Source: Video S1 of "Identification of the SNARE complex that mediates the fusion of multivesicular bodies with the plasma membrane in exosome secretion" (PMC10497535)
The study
The authors ask which SNARE proteins (membrane fusion machinery) act in exosome secretion by MCF-7 human breast cancer cells. Exosomes start as small vesicles inside multivesicular bodies (MVBs), which have an acidic lumen.

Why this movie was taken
It illustrates the live imaging assay used to score secretion. A cell co-expresses EGFP and CD63-mOrange; EGFP alone is presumably the empty-vector control. The caption does not name the cell line, but the methods describe MCF-7. CD63 is a marker of MVBs and exosomes; the mOrange, inserted in its first extracellular loop, is pH-sensitive, dimmer in acid and brighter at neutral pH. TIRF microscopy lights only a thin layer at the plasma membrane next to the glass. The single grey panel is taken to be the mOrange channel. The methods say 100 µM histamine was added before imaging. Frames were taken at 2 Hz for about 7 min (clock printed, h:min:s); the caption gives playback at 26 times normal speed. Scale bar 5 µm.

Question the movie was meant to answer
How does the CD63-mOrange signal near the plasma membrane behave over time, in place and brightness, and can individual secretion events be recognised?

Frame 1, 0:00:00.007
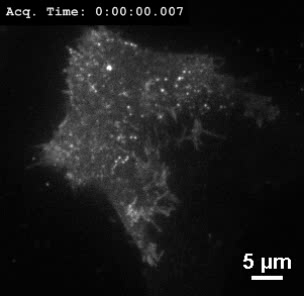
This is the underside of a tumour cell, presumably MCF-7, where multivesicular bodies dock and release exosomes. An MVB holds small vesicles in an acidic lumen, and CD63 sits in both its limiting membrane and those vesicles. The mOrange-bearing loop faces that lumen, so it is dimmed until SNAREs fuse the MVB with the plasma membrane. Fusion lets the lumen neutralise, so CD63 there should brighten abruptly, then fade as it spreads through the membrane or the exosomes drift off. Histamine was added to promote this; in HeLa cells, H1 receptor signalling drives MVB fusion through SNAP23 phosphorylation.

The cell is spread and adherent, with spiky protrusions or retraction fibres along its margins. CD63 already coats its surface: a diffuse glow traces the adherent membrane and the fine processes, as expected for protein facing neutral medium. Dozens of small puncta probably mix MVBs or other endosomes near the membrane with CD63 clusters at the surface. One spot in the upper part of the cell far outshines the rest. It could be a recently fused MVB with exosomes still held there, or simply a large, CD63-rich or less acidic compartment. A single frame cannot decide; a sudden rise in place and the decay that follows would be the signature of secretion.

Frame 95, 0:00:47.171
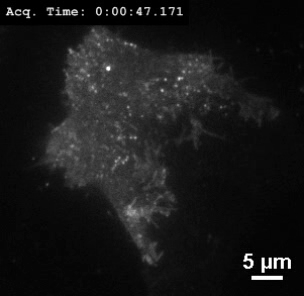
The cell gives its first clear secretion candidate at 0:28, in the upper part of the lower side lobe. No CD63 punctum stands out there beforehand. A bright one appears within a second, loses half its gain in about five seconds and fades over the next quarter minute, with a weak glow widening around it. A small acidic MVB that fuses and neutralises would do this, and the glow could be limiting-membrane CD63 entering the surface. A smaller flare in the tail at 0:41 rises over two seconds and half fades in three. It could be another fusion, or a compartment briefly touching the glass.

A third punctum, between the dominant spot and the nearby margin, brightens more gradually to 0:15 and dims by about 0:27. That slow rise suits a compartment moving toward the membrane better than a fusion.

Most CD63 compartments hold their places, so release is local. The dominant spot persists and becomes slightly more compact. A tethered, CD63-rich compartment, or exosomes retained at the surface, would persist like this. In HeLa cells, CD63 fusion signals last 107 s on average (PMC5839777), so an earlier fusion is not excluded.

Meanwhile the side lobe reshapes from a pointed tip into a broader, rounder edge, probably through actin-driven protrusion and local retraction.

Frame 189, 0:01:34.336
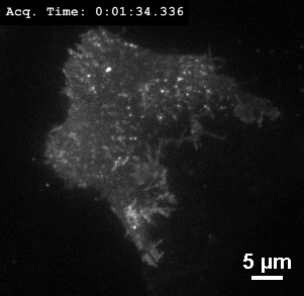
The cell now shows what delivery of CD63 into its surface looks like. In the side lobe at 0:51 a dim CD63 punctum flares within a second; one second later its peak has collapsed and a faint halo about 2 µm wide lies in its place, gone within a few seconds. At 1:04, between the dominant spot and the nearby margin, another flare broadens in the same way as it dims. Loss at the centre with gain around it is what CD63 would do when an acidic compartment fuses and its limiting membrane mixes with the plasma membrane. A vesicle merely visiting the glass should dim without a halo.

Two other flares lack a clear halo. One, in the long arm across the cell from the side lobe, peaks at 0:52 and fades over several seconds. The other, in the upper side lobe, jumps at 1:15 and dims slowly, remaining visible until about 1:30. These may keep CD63 or exosomes at the site, or may be brief approaches to the membrane.

A punctum near the base of the tail strengthens from about 1:10 and is still bright at 1:34; its decay will be the test. The dominant compartment elongates without discharging, perhaps as two compartments lying together.

The side lobe keeps rounding out, and fine CD63-coated processes become visible along the concave margin, probably actin-supported.

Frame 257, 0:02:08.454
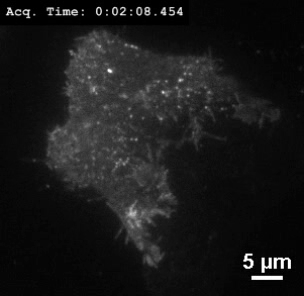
The cell gives two strong secretion candidates of different kinds. Between the dominant spot and the nearby margin, a CD63 punctum doubles the local signal within a second at 1:45, loses half its gain in three seconds and broadens from about 0.7 to 1.2 µm as it fades. That fits an MVB fusing and its CD63 entering the plasma membrane. The cell is slightly out of focus from about 1:40 to 1:49, but neighbouring puncta widen much less, so blur explains only part of the spread.

At the base of the tail, a second flare appears within a second at 1:52. It lies about 0.8 µm from the punctum that has waited there since about 1:10, so it is probably a neighbouring compartment rather than that one fusing late. It loses half its gain in about five seconds and by 2:01 blends into the streaks around it. It stays compact, so CD63 or exosomes may be held at the site, or the compartment may have approached and left the membrane. The waiting punctum itself fades gradually, which does not suggest fusion.

The side-lobe site that flared at 1:15 brightens again near 1:47, during the focus lapse, and is ambiguous.

The dominant compartment stays bright while its long axis swings round. Fine processes project from the tail and side lobe, so the margin keeps remodelling.

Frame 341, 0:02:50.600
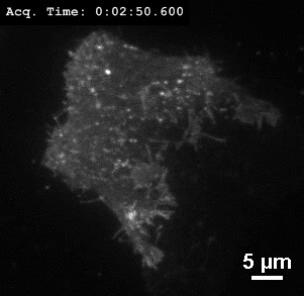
The side lobe now gives the clearest spreading event so far. At the site in its upper part that flared at 1:15, a CD63 punctum rises over two seconds to 2:14, loses half its gain within two more, and by 2:16 a diffuse halo over 2 µm wide surrounds it before fading. Central loss with gain around it fits a fusion that neutralises the lumen and lets limiting-membrane CD63 diffuse into the surface. The lobe's edge is folding nearby, but a fold touching the glass would not be expected to collapse from a point into a halo. A return to the same spot suggests either repeated use of a docking site or one compartment that did not empty the first time.

About 4 µm deeper in the cell, a second CD63 punctum appears at 2:18 and half fades in three seconds, with little spread. This could be another fusion or a brief visit to the membrane.

Below the dominant compartment, a CD63 cluster stretches by 2:19 and resolves into separate puncta, probably by endosomes moving apart rather than by secretion. The dominant compartment stays bright and does not discharge.

The adherent surface remodels more: the side lobe becomes angular again, its long thin process is lost by 2:36, and short processes appear in the notch above it. In the central cell, a hazy CD63 patch sharpens into a curved line, perhaps a ventral membrane fold.

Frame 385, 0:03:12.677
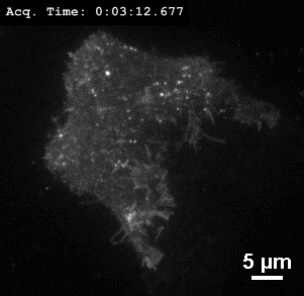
The cell gives a sharp secretion candidate at the top edge of the side lobe, just below the shallow indentation in the margin. A faint CD63 punctum already sits there at 2:50 and 2:58. At 3:01 its signal jumps within a second, making it among the brightest in the cell, then it loses half its gain in about six seconds and remains as a modest spot at 3:12. A docked, acidic MVB that fuses and neutralises would do this. Unlike the event at 2:14, it gains no halo. Limiting-membrane CD63 therefore did not visibly spread, and the remnant may be exosomes or CD63 held at the site. In fibroblasts, CD63 from fused lysosomes can likewise stay in puncta at the fusion site (PMC439782). Without a halo, a move toward the glass is not excluded.

Two seconds earlier, a CD63 punctum in the long arm brightens in one step and dims over about ten seconds, a weaker candidate of the same compact kind.

The curved CD63 line in the central cell reorganises by 3:01 into a slanting strand ending in a punctum, then dissolves into haze by 3:12. Such lability suits a membrane fold or an endosomal tubule rather than release. The dominant compartment stays bright, again showing no sign of discharge.

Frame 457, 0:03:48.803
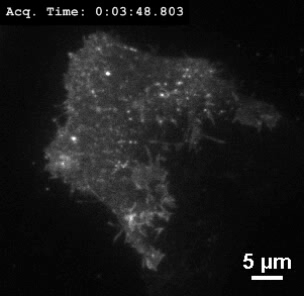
The cell enters its busiest spell, with six flares in 35 seconds. Between the dominant compartment and the nearby margin, two CD63 puncta about 1.5 µm apart flare at 3:14 and 3:17. Each loses half its gain in about two seconds while a halo spreads around it, as expected of limiting-membrane CD63 after fusion. The second reuses the spot that flared at 1:45. In the long arm, the punctum that stepped up at 2:59 is joined by a stronger flare within 0.5 µm at 3:19, which half fades in five seconds. At the arm's base another spreads within a second of 3:37.

In the side lobe, a CD63 patch builds over two seconds to 3:45. Its centre then dims while a cloud around it grows to about 2.4 µm wide by 3:48, at a rate equivalent to about 0.15 µm² per second. The tetraspanin CD9 diffuses at about 0.24 µm² per second in HeLa cells (PMC4036545), so membrane CD63 is a plausible carrier of the cloud. A core persists, perhaps exosomes or CD63 held there. Haze was already present from about 3:36, so other membrane movement may contribute.

Three seconds later and about 4 µm away, the lobe site of the 1:15 and 2:14 flares rivals the dominant compartment; its decay is the next test. This grouping suggests favoured release sites. The remnant of the 3:01 event is essentially gone.

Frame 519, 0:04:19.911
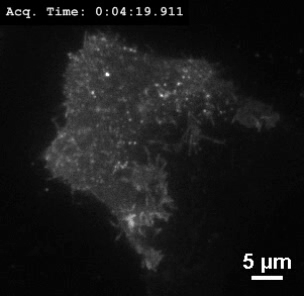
The cell passes the decay test set at 3:48. The CD63 punctum in the upper side lobe loses half its gain in about five seconds, then dims slowly in place until it is barely distinguishable by 4:14. An abrupt rise, fast loss and slow tail fit an MVB that fused and neutralised. A slight gain around it suggests that some of the fast part is CD63 escaping into the plasma membrane, with the tail CD63 or exosomes lingering at the site. The dominant compartment stays bright, so a focus change cannot explain the loss.

At the neighbouring site the core persists at 3:53, fades by 3:58 and merges into scattered small puncta. The cloud thins steadily over half a minute, and by about 4:20 that part of the lobe is back to the level it had before the haze. A pulse of CD63 diluting into the cell surface, or being taken back up, would clear like this, so the cloud supports fusion.

Between the dominant compartment and the nearby margin, another punctum flares within a second at 3:58, half fades in two and is gone by 4:04. It lies within about half a micrometre of the 3:14 flare. Its halo is weak, so a brief approach to the glass remains possible, but this patch of the cell is again the one that flares.

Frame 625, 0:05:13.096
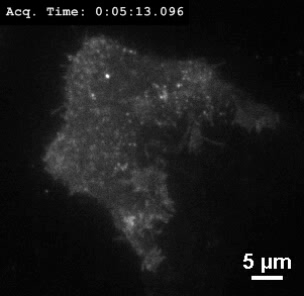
The cell becomes much quieter, but one patch stays active. Between the dominant compartment and the nearby margin, weak CD63 flashes lasting a second or two appear at 4:20, 4:26, 4:43 and 5:06, close to where the 3:14 and 3:58 flares lay. They could be fusions of small, CD63-poor carriers or brief contacts of one moving compartment; none has a halo clear enough to decide. No strong flare occurs elsewhere.

The side lobe's earlier cloud has cleared: CD63 there stays near its level before the event apart from a slight, slow swell around 4:45. The delivered CD63 has therefore diluted or been removed, and a lasting change in membrane–glass contact is not needed to explain the cloud.

The dominant compartment and the small pair below it persist, while the CD63 cluster at the base of the long arm rearranges without dispersing, as expected of endosomes jostling near the membrane. From about 4:10 to 5:13 puncta and fine processes soften together. This suggests slow focus drift rather than simultaneous release, and it makes faint flashes harder to see, so part of the quiet may be lost detection.

The margin stays active: thin CD63-coated processes become visible beside the upper edge of the long arm and on the opposite margin by 4:47, probably filopodia or retraction fibres.

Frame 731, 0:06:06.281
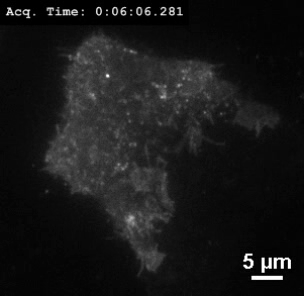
The cell is not fully quiet: two brief CD63 flares occur although focus is at its softest. At 5:16, on the edge of the side lobe toward the tail, a punctum rises over two seconds; a second later its peak has halved while a halo about 2 µm wide forms and then fades. Central loss with gain around it fits fusion and spread of limiting-membrane CD63, and focus drift is too slow to produce it. At 5:34, near the upper edge of the long arm, another punctum doubles the local signal within about two seconds and half fades in five, with a weaker halo.

The small pair below the dominant compartment also changes. Its two puncta dim by 5:31, then a broader, hazier CD63 patch sits there at 5:39 and persists to 6:06. The persistence fits endosomes rearranging or membrane approaching the glass better than fusion. In the central cell, a hazy CD63 patch several micrometres wide peaks near 5:20 and is largely lost by 5:39, with no bright punctum before it. Ventral membrane lifting off the glass is the likelier cause.

Puncta and fine processes sharpen together across the cell at about 5:57, supporting the focus drift suggested earlier. The dominant compartment stays compact and bright. A thin CD63-coated process now projects from the tail tip and another from the long arm's lower edge.

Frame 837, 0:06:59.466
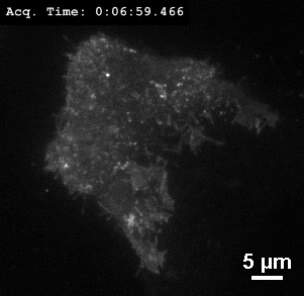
The cell gives one strong secretion candidate and several weaker CD63 changes. About 3 µm from the dominant compartment, toward the upper margin, a faint punctum forms after 6:09, flares within a second at 6:15 to nearly match that compartment, and loses half its gain in four seconds. A dim remnant lasts beyond 6:23. A small MVB fusing and neutralising would do this, with some CD63 or exosomes held at the site. No halo forms, so a brief approach to the glass remains possible.

At about 6:30 the small pair below the dominant compartment brightens and stretches apart over several seconds, much as that cluster did at 2:19, so endosomes moving is likelier than release. On the margin just above the side lobe, a hazy CD63 patch appears at 6:41, stays for eight seconds or so and fades by 6:59. With no flash before it, membrane touching the glass is the likelier cause. In the lobe itself, close to the 3:45 cloud site, a weak patch builds from about 6:37 into a bright punctum by 6:59, perhaps a docked MVB that has just fused; its decay lies beyond this frame.

Over seven minutes, brief single events stand out from mostly stationary CD63 compartments, most of them in the first four. The dominant compartment dims gradually to about half its early signal, more than the surface CD63, but never visibly discharges.

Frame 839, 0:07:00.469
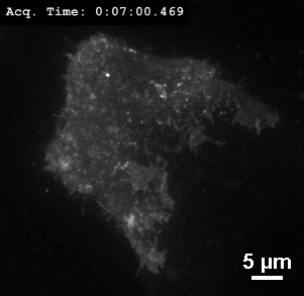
The cell now begins to answer the test left open at 6:59. In the side lobe, the bright CD63 punctum loses its sharp peak within a second and becomes a hazy patch about 2 µm wide around a dimmer core. Such rapid dimming with broadening fits an MVB that has fused and neutralised, with limiting-membrane CD63 diffusing into the plasma membrane. The widening corresponds to roughly 0.2 µm² per second, close to the 0.24 µm² per second measured for the tetraspanin CD9 in HeLa cells (PMC4036545). The core may be CD63 or exosomes still at the site.

The dominant compartment and the cluster at the base of the long arm stay sharp, so a general focus change is unlikely. A compartment simply leaving the glass would dim but should not leave a wider glow at the membrane. This is therefore a strong secretion candidate, although the weak patch already present there from about 6:37 may contribute and full decay is not seen. The rest of the cell is essentially unchanged.

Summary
The ventral face of a tumour cell, presumably MCF-7, holds MVBs whose acidic lumen dims CD63-mOrange. When SNAREs fuse an MVB with the plasma membrane, the lumen neutralises and CD63 should brighten abruptly, then fade as it spreads or exosomes leave. Most compartments hold their places for seven minutes, but more than twenty brief local flares occur among them.

About twenty come in the first four minutes and only a handful afterwards. Focus softens from about 4:10 to 5:57 and hides faint flashes, but few follow after it recovers, so release probably declines. Without frames from before histamine, a response to it cannot be shown.

Clear spreading follows the flares at 0:51, 1:04, 2:14, 3:14, 3:17, 3:37, 3:45, 5:16 and 6:59, and probably 1:45. Those at 1:15, 1:52, 3:01 and 6:15 stay compact; others, including 0:28 and 3:48, show weak or uncertain halos. The brightest compartment dims gradually to about half and never visibly discharges. One lobe rounds out early, and thin CD63-coated processes come and go.

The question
The movie answers this largely. CD63-mOrange behaves in three ways: a diffuse surface glow, mostly stationary puncta, and local flares that usually rise within one or two seconds. Individual events can be recognised. The best evidence is a point that collapses into a halo, as at 2:14 and 3:45, because a vesicle leaving the glass should dim without one. The halos widen at roughly 0.1–0.4 µm² per second, plausible for a tetraspanin in membrane.

This supports fusion, not necessarily exosome release. Lysosomes also carry CD63 and fuse (PMC439782), and most flares here halve in one to six seconds, whereas CD63 fusion signals in HeLa cells last 107 s on average (PMC5839777). Compact flares could still be brief approaches to the glass.

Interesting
1. Flares reuse places. In the upper side lobe, 1:15, 2:14 and 3:48 coincide within about 0.2 µm, as do 1:45 and 3:17 between the brightest compartment and the margin. Flares lie within 1.3 µm of each other far more often than randomly placed ones would. Docking machinery could concentrate there, or one compartment may open repeatedly. Confidence in the clustering is good, in the cause low. Map events in many cells alongside SNAP23 and a membrane dye.

2. Spreading and compact flares may differ in cargo: limiting-membrane CD63 can diffuse away, while exosomes may stay trapped. This is a guess. A pH-sensitive tag on CD63 together with a lumenal dye would separate them.

3. The brightest compartment shifts largely in step with a CD63 punctum on the glass beyond the margin, so most of its motion is stage drift and it is anchored. It could be exosomes trapped under the cell or a weakly acidic endosome. A brief acid wash should dim only CD63 exposed to the medium. The outside punctum could be exosomes deposited earlier, a migrasome or torn membrane; electron microscopy would help.

